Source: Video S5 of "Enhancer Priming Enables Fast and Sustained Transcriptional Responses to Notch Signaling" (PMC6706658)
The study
The authors image nascent transcription live in Drosophila embryos with the MS2-MCP system, to learn how enhancers read Notch activity (its intracellular domain, NICD).

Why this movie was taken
Two mesectoderm enhancers, m5/m8 (left) and sim (right), each drive an MS2 reporter through the peve promoter. Both embryos carry eve2-NICD, which supplies extra NICD in a stripe orthogonal to the mesectoderm. Maximum projections of MCP-GFP (nascent transcripts) are overlaid with tracked nuclei; each nucleus is filled in grey by its brightest GFP pixel, so brighter means more reporter signal. Outlines mark nuclei scored as active in the analysed regions: green, dorsal ectoderm (DE); blue, neuroectoderm (NE); purple, mesectoderm (MSE); red, mesoderm (ME). Whether an outline means active at that moment or at any time is not stated. Ventral view, anterior left. 29 planes, 1 µm apart; 0.36 µm per pixel (400 x 400 pixels per panel); 15 s per frame; printed clock 0:00:00 to 1:06:45 (h:mm:ss), nuclear cycle 14 into gastrulation.

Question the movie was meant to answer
Where and when does each reporter show transcription when extra NICD is present, and how does signal behave over time in each region?

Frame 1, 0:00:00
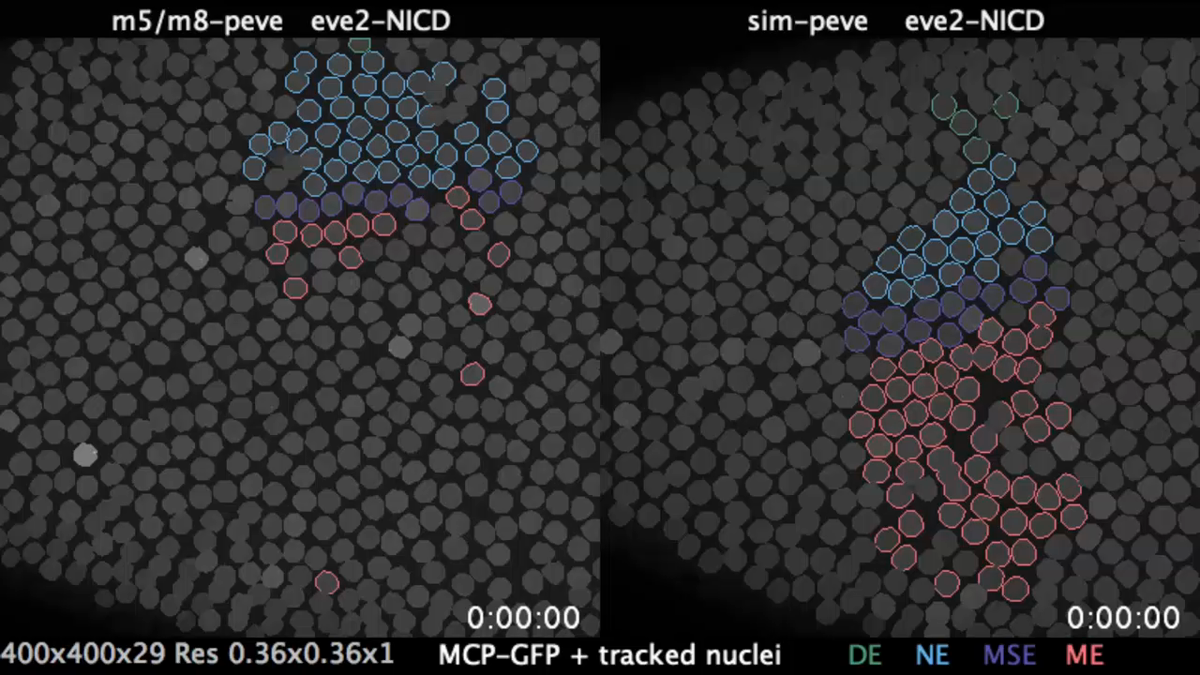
The ventral blastoderm is a single sheet of nuclei at the start of cycle 14, when membranes normally begin closing around each nucleus. From other work, Delta from the mesoderm activates Notch in the bordering mesectoderm. The released NICD joins Su(H) and Mastermind at enhancers such as m5/m8 and sim, with Dorsal and Twist helping to set where they can respond, while Snail represses such genes in the mesoderm. Here the eve2 stripe adds NICD across these territories without needing the ligand, so the two enhancers can be compared in nuclei with different factors. Nascent MS2 RNA recruits MCP-GFP to the transcribing locus, raising the nucleus's brightest pixel.

Neither reporter is detectably firing in a regional pattern yet: outlined nuclei are about as dim as their unoutlined neighbours, a uniform level that probably reflects unbound MCP-GFP. The few brighter nuclei, mostly scattered outside the outlined m5/m8 group, could be sporadic transcription or background. Since outlines already surround dim nuclei, they probably mark nuclei active at some point in the movie. If so, they forecast m5/m8 responding mainly in neuroectoderm and mesectoderm with few mesodermal nuclei, and sim responding in a narrower neuroectodermal group but many mesodermal nuclei. Later signal must test that.

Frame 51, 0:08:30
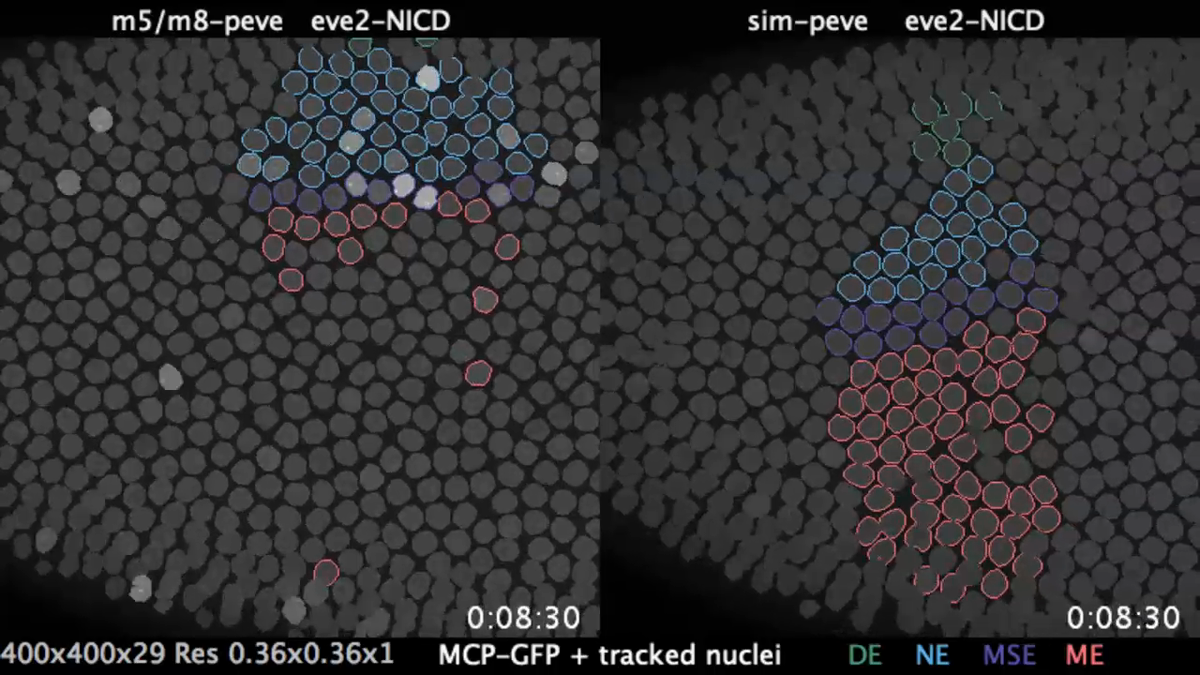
The m5/m8 enhancer fires in individual nuclei while sim stays silent in every region. Its first bursts are scattered: in the first three minutes nuclei deep in the mesoderm fire, as well as a few mesoderm nuclei at the border, and most lie outside the outlined stripe. Central mesoderm firing then falls away after about 4:00 and is nearly gone by 8:30, as activity concentrates on the flanks. Mesectoderm nuclei become strong from about 4:15, and scattered neuroectoderm nuclei join by 5:30 to 8:30. This narrowing is what accumulating Snail repression in the mesoderm would produce, though burst ends would look the same. Puncta inside some nuclei support genuine nascent transcription, and bursts fade or shift between neighbours, so nuclei are not synchronised.

The early activity probably depends on maternal and early factors such as Dorsal and Twist rather than on extra NICD. This study's other recording of the embryo shows the enhancer already firing across the field in cycle 13, and an embryo without eve2-NICD, probably carrying the same reporter, also fires briefly at the start of cycle 14. Sim shows almost none of this early firing, so it may need NICD or a later cofactor. Outlines persisting around silent sim nuclei strengthen the active-at-some-time reading.

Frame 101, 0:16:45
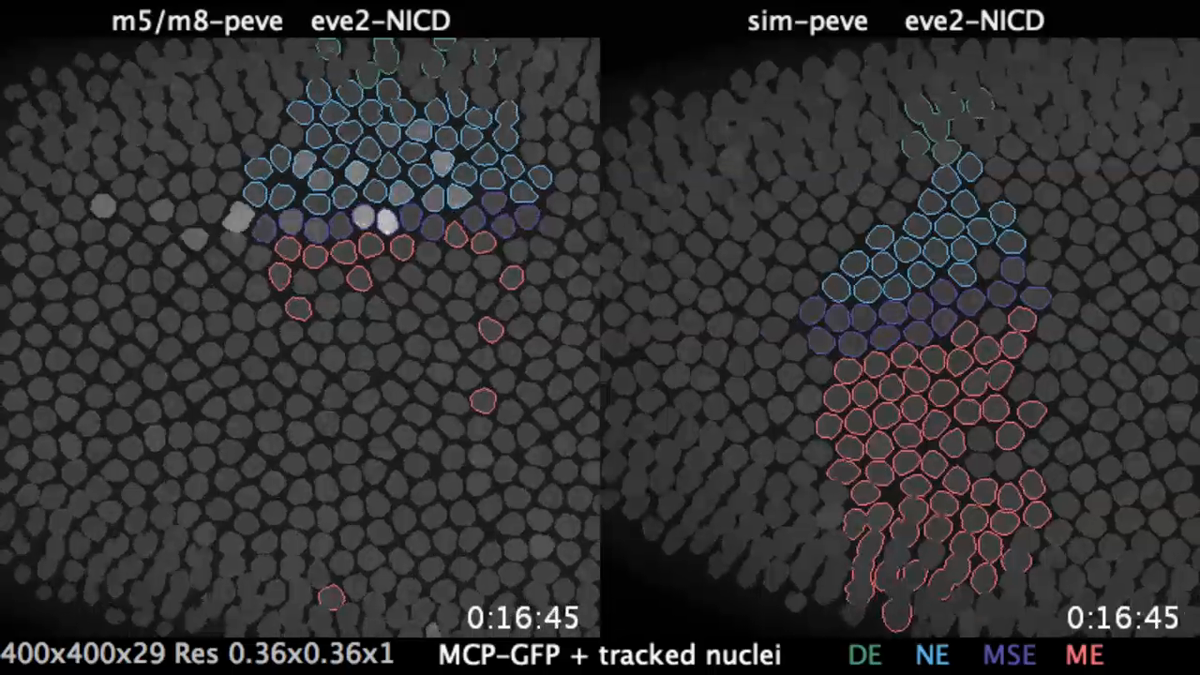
The m5/m8 enhancer's first round of firing dies away and a second begins, while sim stays silent in its outlined regions. Mesectodermal bursts weaken by 11:15, and by 14:00 almost every outlined nucleus is near baseline. By 15:30 a cluster of neuroectodermal nuclei close to the mesectoderm is firing, and by 16:45 two mesectodermal nuclei are strongly active.

The lull suggests two phases: early, transient activation probably supported by Dorsal and Twist, then renewed activity as NICD accumulates. The new cluster is a good candidate for the first eve2-NICD response, because this study's two embryos without eve2-NICD show no mesectodermal or neuroectodermal firing at this age; theirs begins no earlier than about 26 to 28 minutes. A few nuclei anterior to the outlined group, roughly in line with the mesectoderm, also fire. That is too early for endogenous Notch by the same comparison, so they probably lie at the weak edge of the eve2-NICD domain or retain early activity.

The m5/m8 mesoderm stays essentially dark, consistent with Snail repression. Sim's silence suggests that it needs a higher or longer NICD input, or a later cofactor.

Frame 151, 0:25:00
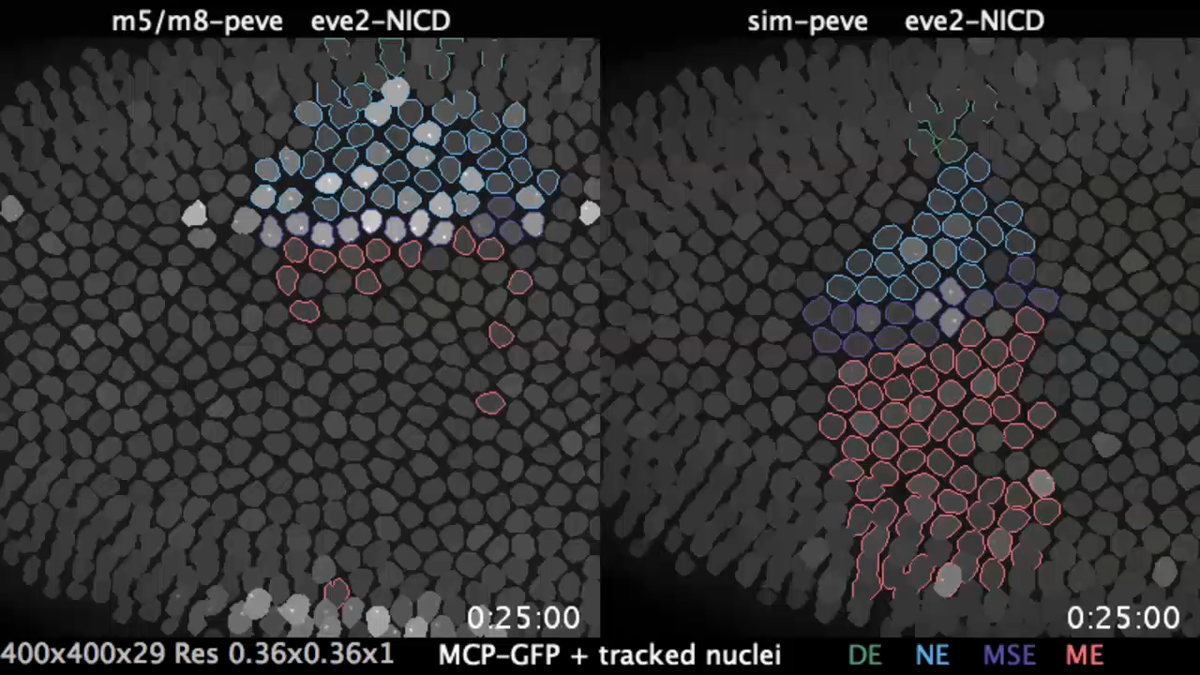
The m5/m8 enhancer's second phase becomes a sustained regional response, and sim now begins firing. Between 18:00 and 21:00, m5/m8 transcription spreads through the neuroectoderm toward its dorsal edge, and by 23:00 to 25:00 nuclei at the border with the dorsal ectoderm fire too. Neuroectodermal nuclei still brighten and dim individually, whereas most outlined mesectodermal nuclei stay active from about 21:00, many with clear puncta. Accumulating eve2-NICD is the likely cause: in this study's embryos without it, mesectodermal firing has not yet begun at this age. The steadier mesectoderm probably reflects local factors that prime the enhancer there. A few nuclei in line with it just beyond the stripe also fire. From 19:30 a cluster on the opposite flank of the mesoderm, roughly level with the stripe, lights up too, while the mesoderm between stays essentially dark apart from brief, weak border signals, as Snail repression predicts.

Sim's first signals appear about 22:15. By 25:00 a few mesectodermal, neuroectodermal and mesodermal nuclei are on, though weaker than m5/m8. The delay fits a higher NICD threshold or a late cofactor. Its scattered mesodermal firing hints that extra NICD can partly overcome repression there.

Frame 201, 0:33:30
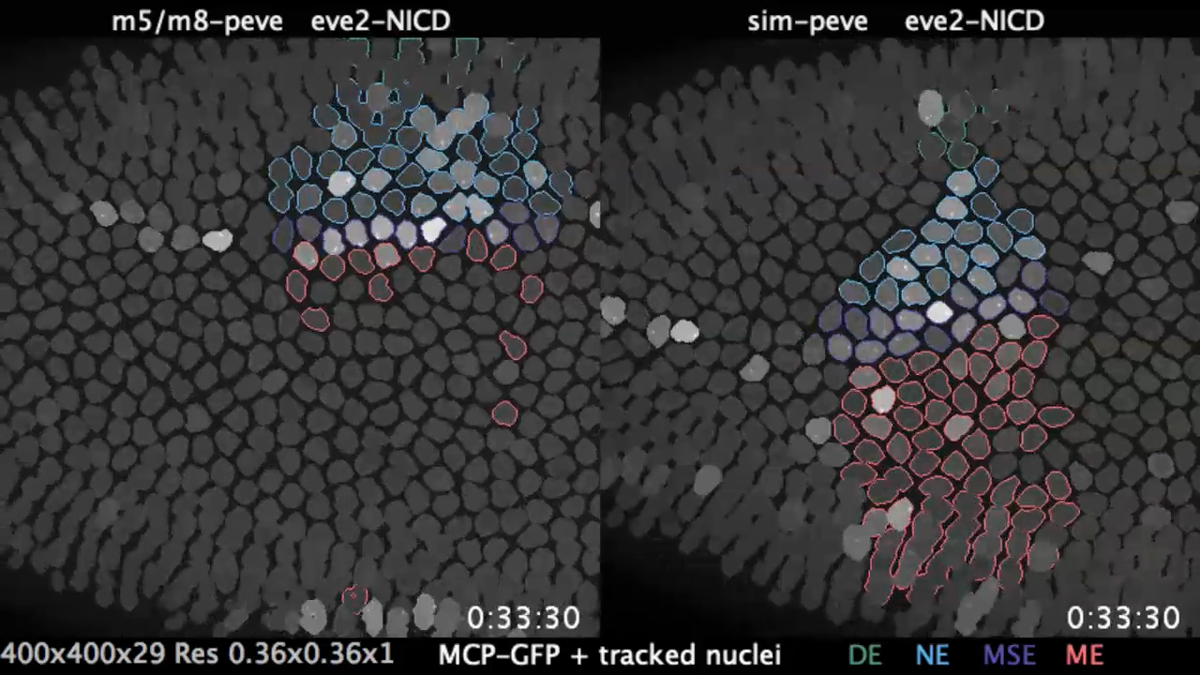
The sim enhancer now enters its own sustained phase in the stripe, roughly ten minutes behind m5/m8. From 28:00 neuroectodermal nuclei join the mesectoderm, and by 32:00 to 33:30 most outlined nuclei in both regions are raised, many with puncta. A few dorsal ectoderm nuclei at the top of the stripe also fire one at a time, at about 30:30 and again from 32:30, so sim can respond there, but not in a coordinated way.

A line anterior to the stripe, in register with the mesectoderm, fires persistently from about 29:00 to 32:00. The matching m5/m8 line also becomes persistent only from about 32:00, and both embryos without eve2-NICD in this study begin mesectodermal firing after about 26 minutes. So the two enhancers read endogenous Notch at similar times, and sim's lag is specific to the early ectopic NICD. That fits a higher NICD threshold better than a fixed late cofactor, though the embryos may differ slightly in stage.

In the mesoderm, sim fires in scattered nuclei; one near the border stays strong from about 30:30 to 33:30 while most neighbours remain dim, so extra NICD overcomes repression, presumably by Snail, only in some nuclei. The m5/m8 response peaks at about 24:00 to 30:00, then weakens and becomes patchier in neuroectoderm and mesectoderm. Its mesoderm remains mostly silent, with only a few border nuclei active.

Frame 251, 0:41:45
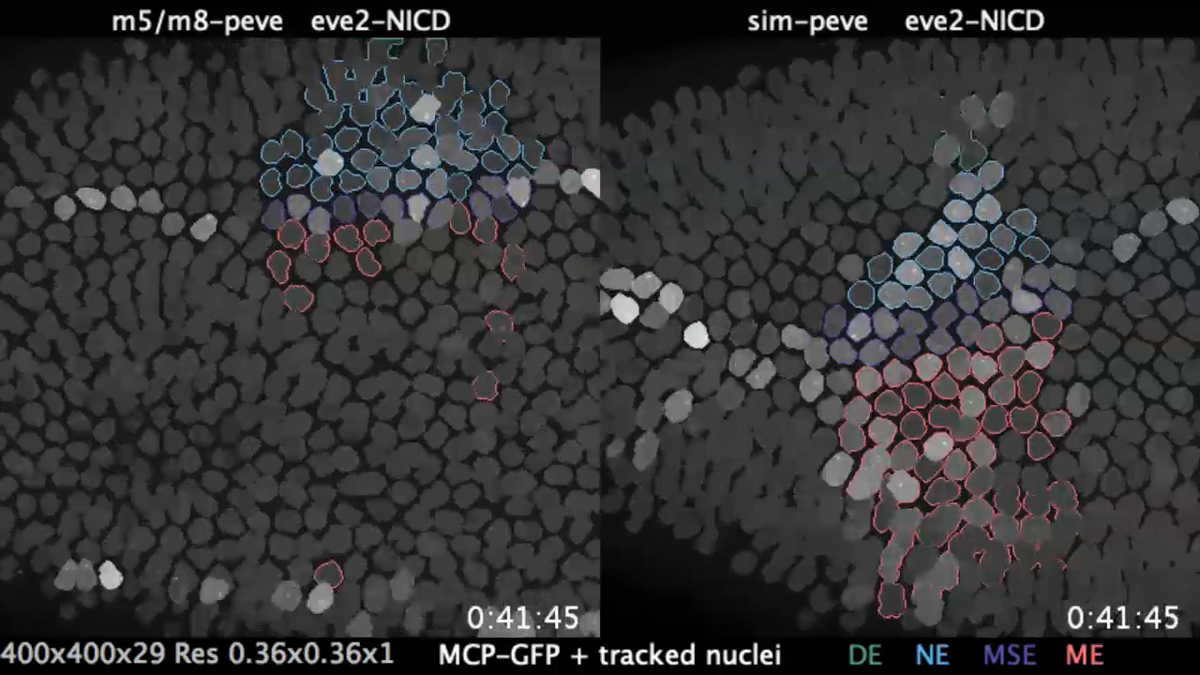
The two enhancers now diverge: m5/m8 loses much of its stripe response while sim sustains and broadens its own. About 15 neuroectodermal puncta persist in the m5/m8 stripe until about 38:30, then roughly half are lost by 41:00, leaving a few strong neuroectodermal nuclei and patchy mesectoderm by 41:45. Yet mesectoderm in line with the stripe still fires anterior and posterior to it, so the enhancer has not shut off generally. From other work on this same combination, m5/m8 output passes through a trough shortly before the mesoderm invaginates (PMC9183233). Waning eve2-NICD or negative feedback within the stripe could produce it, though neither is measured here. More nuclei are lit along the opposite flank, but from about 40:00 the embryo rolls that flank further into view.

Sim stays active through neuroectoderm and mesectoderm. From 34:45 its mesectodermal line fills in anterior to the stripe and, by 39:00, posterior to it, consistent with endogenous Notch. Several dorsal ectoderm nuclei capping the stripe are on together around 40:00 to 41:45. Mesodermal firing still moves between nuclei but involves many more by 41:45, particularly toward the stripe's anterior side, so my "only in some nuclei" was too restrictive. Accumulated NICD or weakening Snail repression could explain this; m5/m8 mesoderm remains largely dark, arguing for an enhancer-specific difference.

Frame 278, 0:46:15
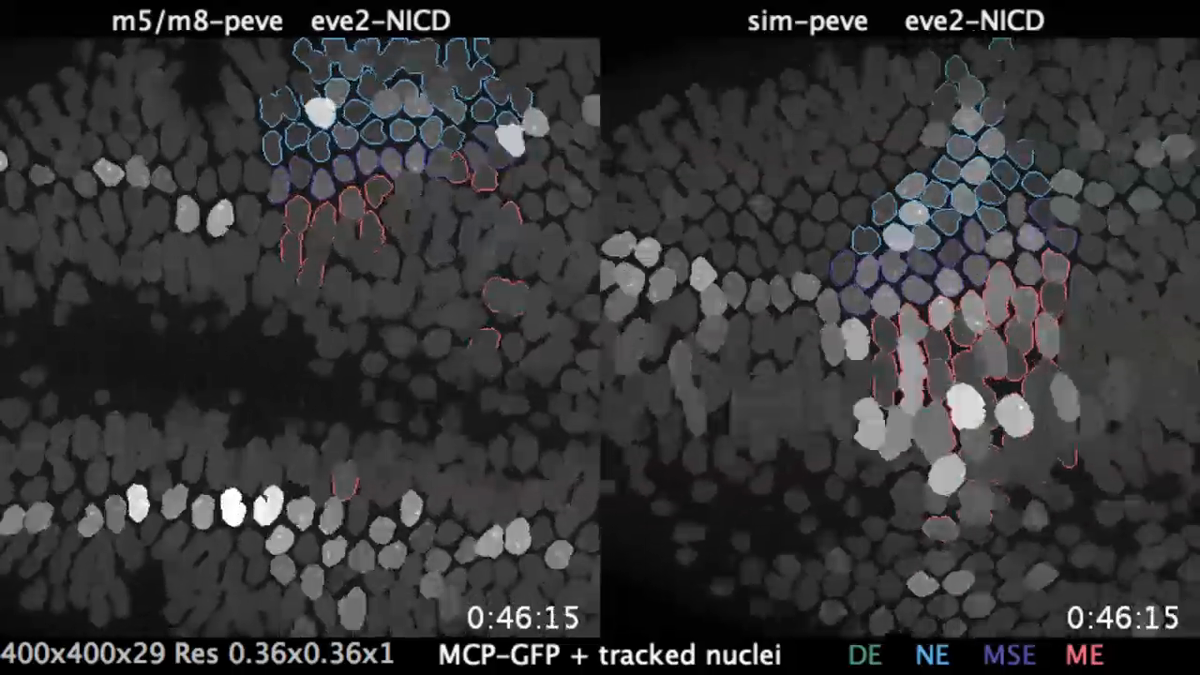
Both embryos are now gastrulating: the mesoderm begins to invaginate, and neighbouring cells stretch toward the furrow. In the m5/m8 embryo, a gap opens along the ventral midline from about 43:15. The opposite mesectoderm comes into view, firing in a nearly continuous row. Most of its displacement so far is the whole embryo rolling, because the stripe-side mesectoderm shifts the same way by a similar 16 µm between 40:00 and 46:00 and the two rows stay about 85 µm apart. The m5/m8 mesoderm stays largely dark even as it folds.

Sim transcription instead strengthens in the stripe's mesoderm. Strong nuclei with puncta appear at 42:30, many more by 44:00 to 45:30, and a few very bright ones remain near the furrow at 46:15. Invagination therefore does not immediately stop it, although overlapping nuclei make late counts unreliable. Sim's neuroectoderm and mesectoderm meanwhile look weaker and patchier.

The m5/m8 stripe is at its low point: its mesectodermal signal has fallen to roughly a quarter of the earlier peak, with dimmer individual puncta, and only isolated neuroectodermal nuclei remain strong. Yet nuclei beyond the opposite mesectoderm, level with the stripe, are active. Together with sim's mesodermal firing, this weakens a simple waning-NICD explanation; local feedback or changing cofactors may also contribute.

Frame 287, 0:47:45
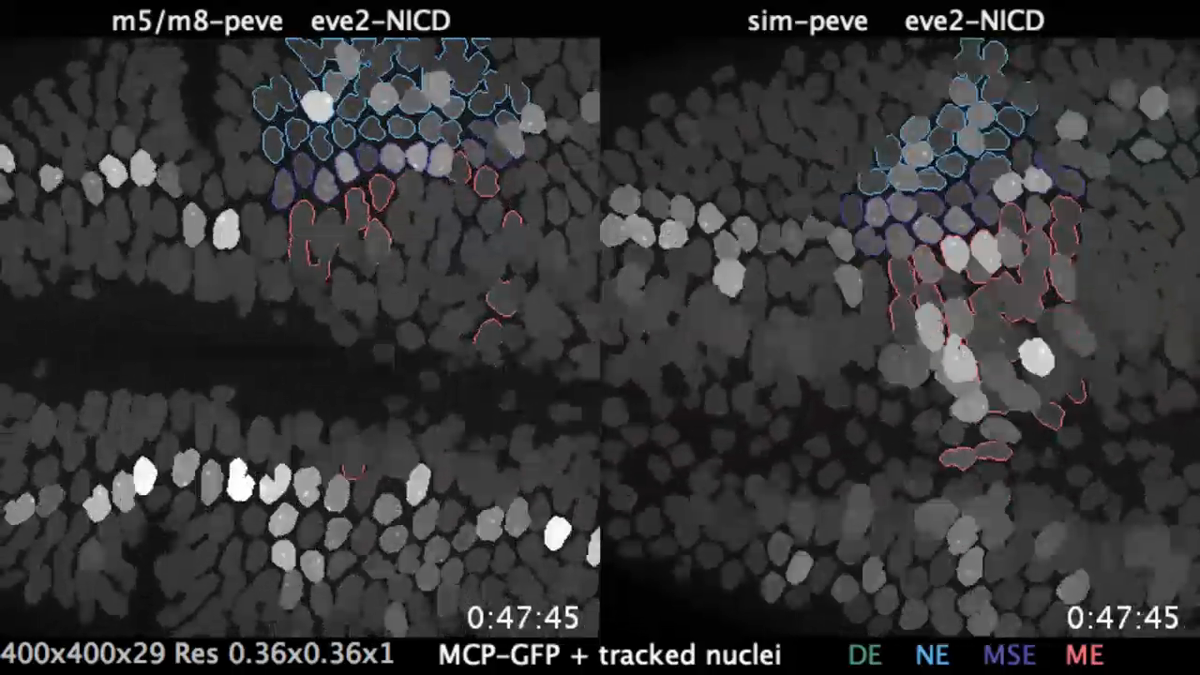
Gastrulation continues to fold the mesoderm, and the flanks now begin to converge while each enhancer keeps its own regional preference. In the m5/m8 embryo the opposite mesectoderm moves toward the midline, narrowing the gap, and its nearly continuous row fires more strongly. Its typical punctum is about 1.4 times brighter than at 41:00 to 43:00, and so is that of the stripe-side mesectoderm anterior to the stripe, so better viewing of one flank does not explain it. From other work, mesectodermal output of m5/m8 and sim rises up to twofold as invagination starts, downstream of Notch cleavage and dependent on the tissue movements (PMC9183233); the timing here fits. The stripe's mesectoderm also looks modestly stronger by 47:45, with several puncta, and a few neuroectodermal nuclei remain active, so m5/m8 is reduced here, not off. Its mesoderm stays dark. A cleft just anterior to the stripe on both flanks is probably the cephalic furrow.

Sim still fires in the stripe's mesoderm, but fewer nuclei are very bright than at 46:45: one near the furrow persists, and two next to the mesectoderm carry clear puncta. Some deep nuclei dim and recover within 30 seconds, too fast to read confidently as promoters stopping and restarting; folding, overlap or tracking probably contributes. Sim also remains active in the mesectodermal line anterior to the stripe, and several nuclei on the opposite flank, level with the stripe, are raised, consistent with NICD acting on both sides.

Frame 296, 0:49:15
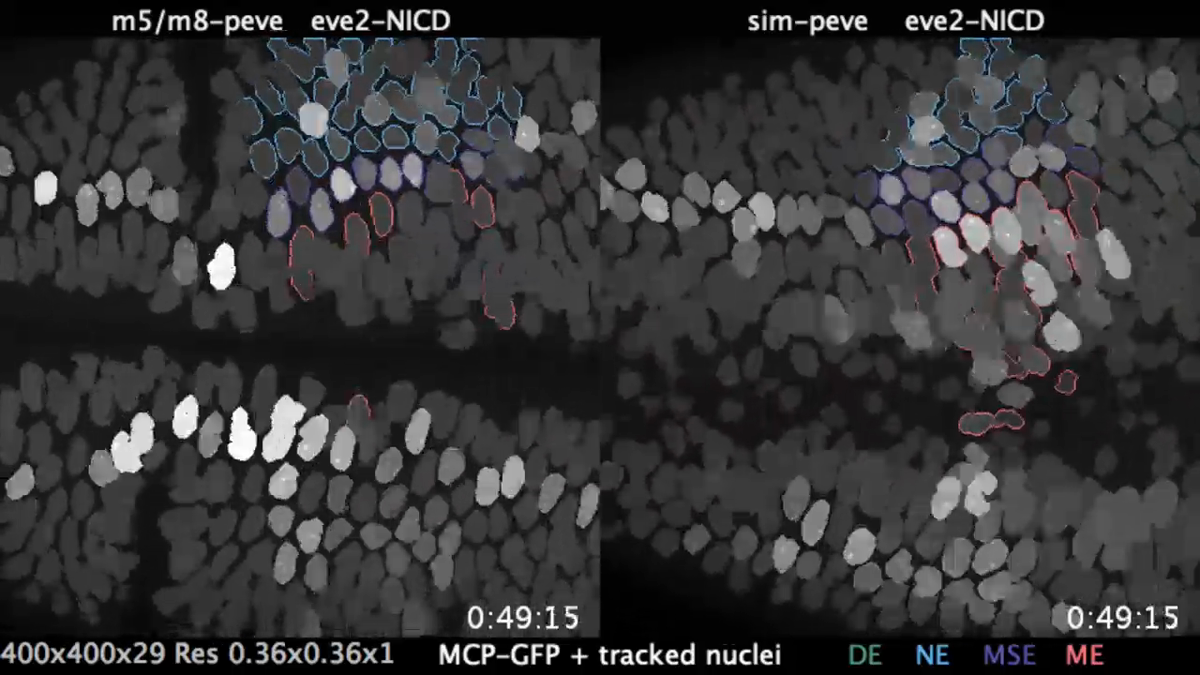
The two enhancers keep their different territories as the furrow narrows, and sim's response on the opposite flank becomes clearer. In the sim embryo, two or three nuclei level with the stripe, across the furrow, brighten from about 48:30 and are strong at 49:15. More nuclei in a row on that flank are also raised, probably its mesectoderm, plus ectoderm within the stripe, rotating into view. Sim's mesodermal firing now includes a run of strong nuclei beside the mesectoderm, with others reaching toward the furrow, while most outlined neuroectoderm is dim.

In the m5/m8 embryo, the opposite mesectoderm is carried closer to the midline without losing activity, so tissue movement does not interrupt transcription. A strong nucleus near the cephalic furrow also stays on as it moves ventrally. The stripe's mesectoderm remains active, and its mesoderm dark.

Many nuclei flicker between 15-second frames. Nascent transcripts normally persist longer than that, so this probably reflects sampling of a tiny spot or merged nuclei, not bursts.

